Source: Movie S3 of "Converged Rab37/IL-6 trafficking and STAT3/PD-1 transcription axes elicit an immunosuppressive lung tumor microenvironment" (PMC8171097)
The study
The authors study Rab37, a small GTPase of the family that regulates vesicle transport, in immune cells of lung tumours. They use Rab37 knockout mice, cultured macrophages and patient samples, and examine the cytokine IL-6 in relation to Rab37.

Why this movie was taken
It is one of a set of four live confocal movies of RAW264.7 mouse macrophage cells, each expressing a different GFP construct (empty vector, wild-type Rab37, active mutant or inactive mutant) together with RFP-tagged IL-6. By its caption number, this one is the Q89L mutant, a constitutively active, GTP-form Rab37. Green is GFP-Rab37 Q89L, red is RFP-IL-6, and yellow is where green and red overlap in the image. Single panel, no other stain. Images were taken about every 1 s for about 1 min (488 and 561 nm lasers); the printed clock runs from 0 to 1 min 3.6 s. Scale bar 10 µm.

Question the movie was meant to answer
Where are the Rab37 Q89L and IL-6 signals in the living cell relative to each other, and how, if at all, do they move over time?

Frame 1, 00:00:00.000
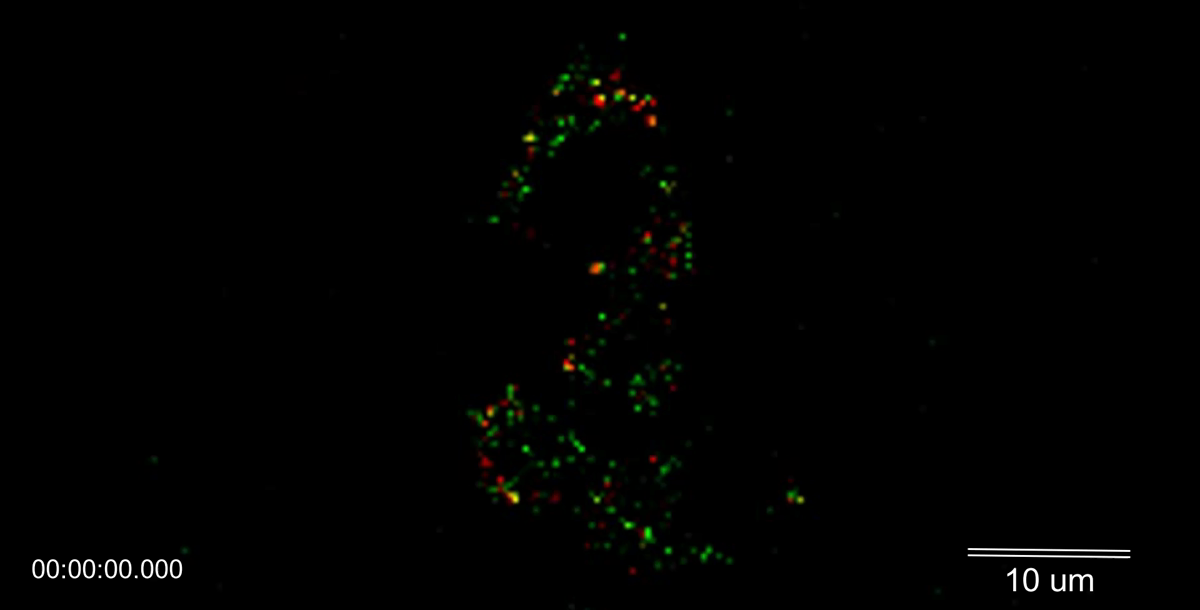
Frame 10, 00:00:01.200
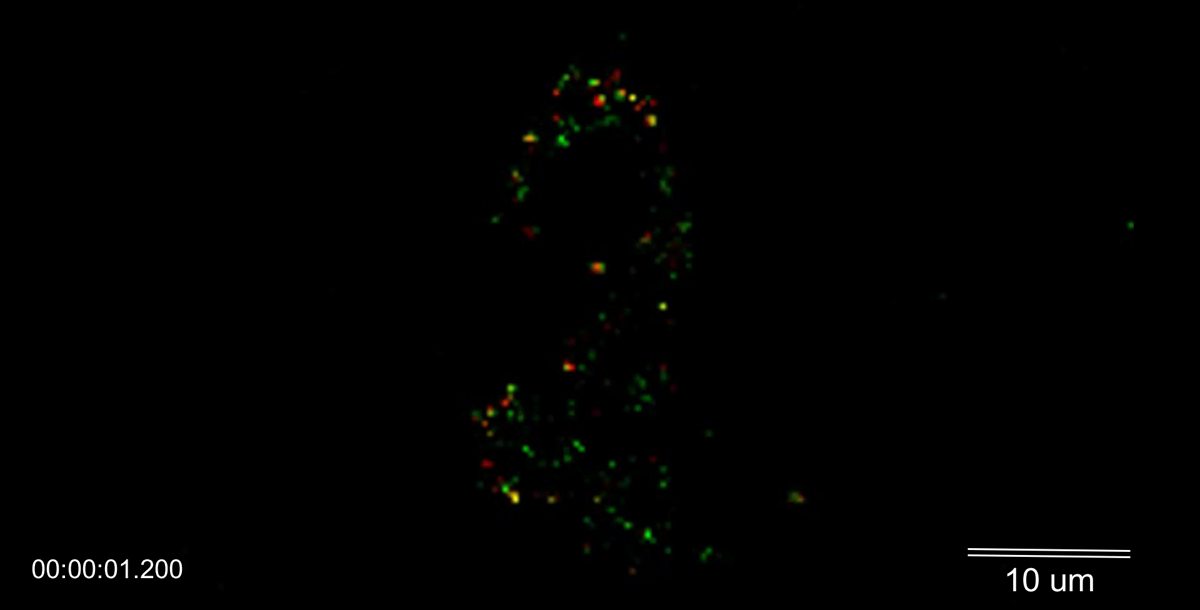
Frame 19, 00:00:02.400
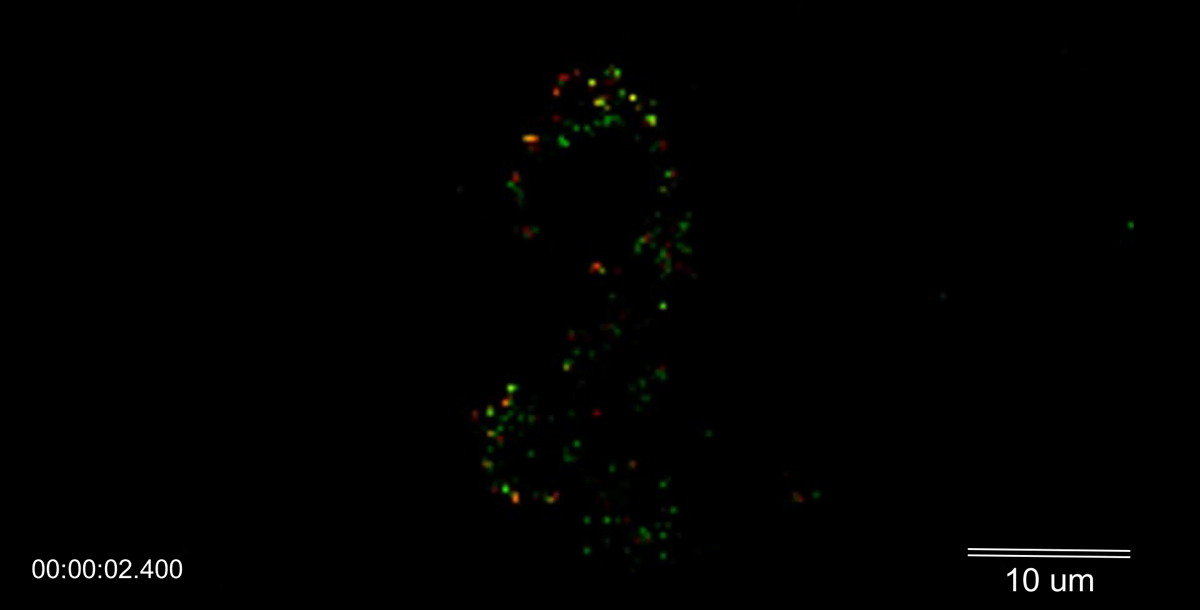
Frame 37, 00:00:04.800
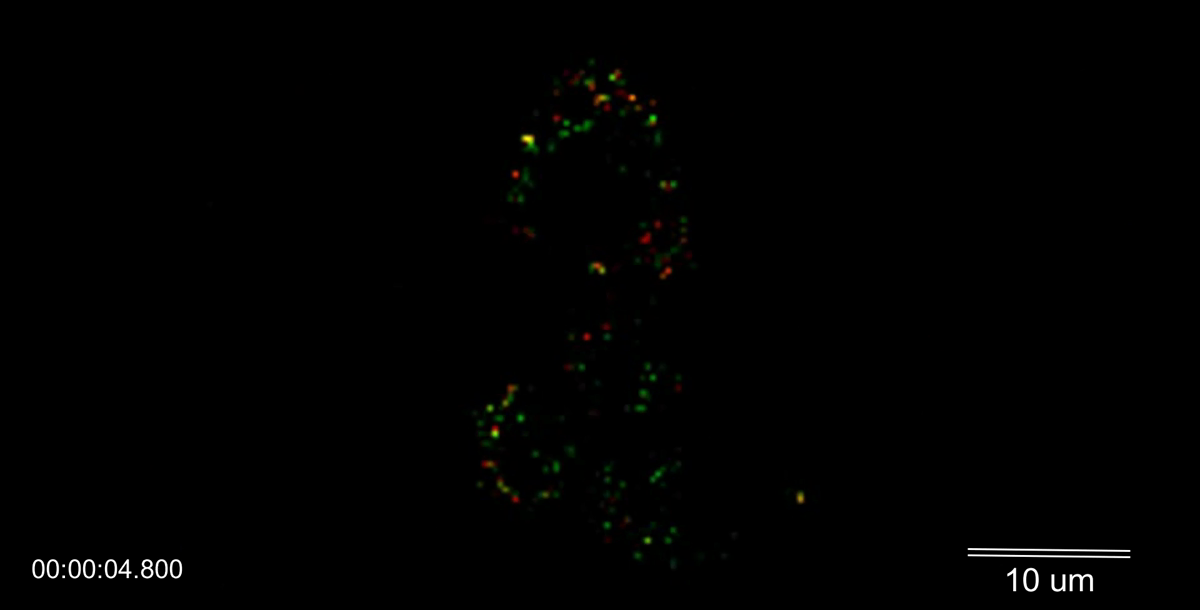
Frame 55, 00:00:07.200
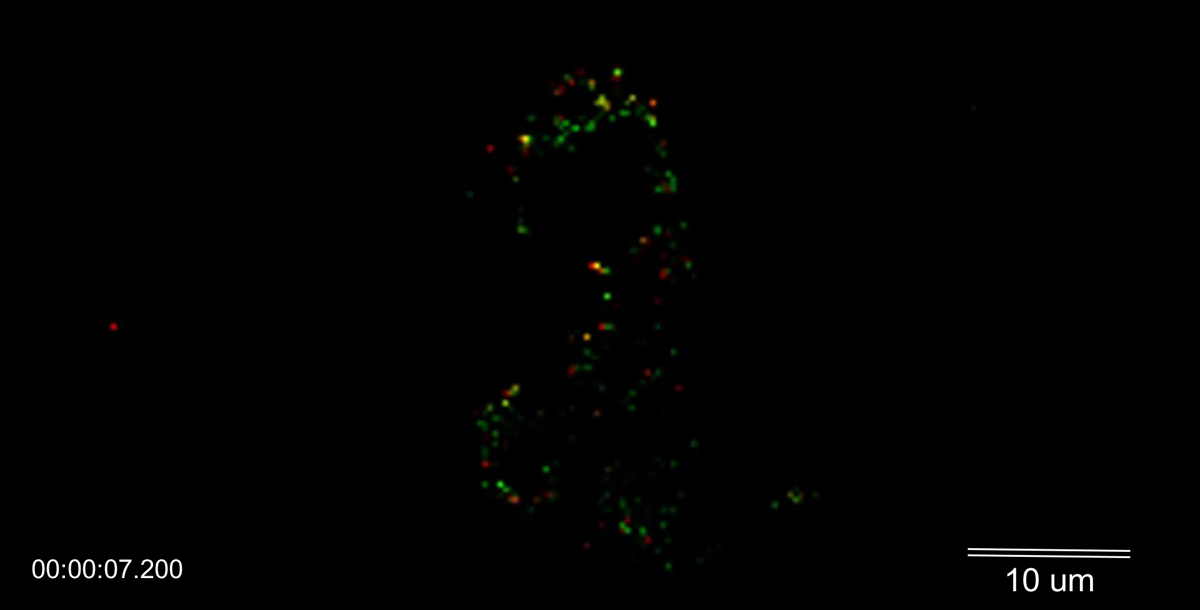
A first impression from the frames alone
One Rab37/IL-6 compartment creeps with both signals together while its neighbours stay fixed. Seen: this compartment shifts gradually by nearly 0.9 µm along the nuclear edge and outward by about 45-50 s, with Rab37 and IL-6 moving together. The compartment at the nuclear edge facing the narrow body ends within about one image sample of where it began, so cell or stage drift cannot explain the creep. After about 53 s the weaker signal seems to lie slightly back toward the nucleus, so the path may not be one-way. Inference: the two proteins probably share a membrane or a tightly tethered cluster here. A speed near 0.02 µm per second suits tethered or cytoskeleton-coupled drift better than a processive motor run. Fixed and creeping sites suggest at least two anchoring states.

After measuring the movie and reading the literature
One vesicle spot creeps while neighbours stay put
In one macrophage making an always-active Rab37, a spot carrying both Rab37 and IL-6 slides about 0.9 micrometre in 45 seconds while several nearby spots barely move, and a similar creeping spot appears in the one movie of normal Rab37, so this looks like ordinary mixed slow and still vesicle behaviour.

What remains untested comes first: there is no cytoskeletal label, drug, single-label control or 3D data, so no mechanism can be tested, and motion cannot be called driven.

The observation itself holds, for one compartment in one cell. The movie has 54 scans at 1.2 s. Tracked separately in red and green, the compartment moves a net 0.91 µm between the first 6 scans and scans 33-40, along the same path (correlations 0.93 and 0.88). Average speed is about 20 nm/s to 44 s, uneven, then partly reversed as the signal fades. It is the only one of 11 measurable persistent spots to exceed 0.5 µm, although one further weak track of 0.73 µm stays unresolved.

The nuclear-edge anchor moves 0.04 µm, ruling out whole-cell drift. The two nearest neighbours, about 2 µm away, show no lasting shift when tracked with a tight window; an earlier wide tracker misread them. The spot does not broaden in transit, and two fixed spots exchanging brightness fit more than twice as badly. A three-site relay fits only 1.3 times worse, because the path is about three native pixels.

The interpretation goes further than the data. The labels share the slow shift, but their scan-to-scan steps correlate only 0.32 and 0.14. Bleed-through or an autofluorescent granule is not excluded, though the varying red/green ratio argues against it. Random step directions give this displacement in 1.6% of draws, so among 17 seeds one such spot is expected with 24% probability. Displacements are graded, not two-state. The drawn outline beside the spot leaves very local edge movement possible.

It is not special to active Rab37: in the wild-type movie one two-colour spot creeps 0.86 µm beside spots moving 0.22-0.25 µm. That is 1 of 3 other movies; the empty-vector and inactive-mutant movies have too few followable spots to test absence.

Fig 2L already arrows this spot at 0, 10 and 30 s as a trafficking vesicle. The text mentions only faster trafficking, and tracking was done only on TIRF movies. Mixed still and moving endosomes are well known for Rab5, and slow tethered motion for recycling vesicles. New here is only the measured speed and contrast for Rab37/IL-6 spots in two movies. Interest is low.

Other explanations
1. Hindered random walk with no drive (a version of the main explanation, not exclusive of it): about 40%. For: 24% chance of one such spot among 17, uneven speed, late reversal. Against: exponent 1.41 and a second creeper in S2 with p = 0.009.
2. Local movement of cell edge or cytoplasm carrying the spot: about 12%. For: Fig 2L draws the outline beside this spot; an edge spot in the other lobe, (482,460), also moved 0.40 µm. Against: the two nearest neighbours, about 2 µm away, show no lasting shift. No brightfield series, so deformation within less than 2 µm is untested.
3. Whole-cell or stage drift: under 2% (anchor 0.04 µm).
4. Two fixed spots, one fading as another appears: about 3% (2.2-2.3 times worse). A relay of three or more closely spaced sites: about 10%, not excluded at this pixel size.
5. Bleed-through or a broad-band autofluorescent granule, making joint motion trivial: about 15%. For: no single-label control; two-colour spots also occur in the empty-vector movie (5 of 13 bright spots). Against: red/green ratio 0.58-2.12 (5th-95th percentile), detrended brightness correlation 0.16, though noise alone could lower it.

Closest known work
Nearest: PMC8394768 (opened): over 100,000 GFP-Rab5 endosome tracks split into slow endosomes (some jiggling in one place throughout) and fast superdiffusive ones. Same: still and moving carriers coexist. Differs: Rab5 in MRC5 cells, no cargo colour.
PMC8171097 (source; opened): same spot arrowed three times in Fig 2L; no speed, no comparison with still neighbours.
PMC2533098 (opened): myosin-Vb as dynamic tether; speeds 0-0.15 µm/s binned as stationary and actin-based. Differs: transferrin and myosin-Vb in HeLa, with perturbation.
PMC4071412 (opened, a check, review): short-range myosin motion and tethering of Rab11 recycling vesicles.
PMC8690922 (opened): same group, Rab37 with CHI3L1 in RAW264.7; co-localised signals shift while controls barely move.
PMC12579954 (opened with keywords, no match; abstract): IL-6 exocytosis and VAMP3.
Left as new: only a measured slow speed (about 20 nm/s) and a fixed-versus-creeping contrast for Rab37/IL-6 spots, in 1 Q89L and 1 wild-type movie.

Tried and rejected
Stage drift: rejected, anchor 0.04 µm. Two-site hand-off: rejected in main and S2; three-site relay not firmly rejected in main. Driven motion: not established after selection. Two anchoring states: not supported (graded displacements).
Failed measurements: a wide tracker on the nearest neighbours hopped or was pulled (556,119 read about 0.4 µm from first to last window; 560,139 jumped to other spots); a tighter tracker with four seeds and mean-image peaks replaced it. First S1 sampling found only 3 scans; redone at fixed 9-frame spacing. One S2 seed at (535,195) also looks like a hop and is not used. Tracks (564,77) and (652,101) set aside by eye; (490,410) unresolved. S5 and S6 (TIRF) not opened: different construct, no two-colour tracks in Fig S2.

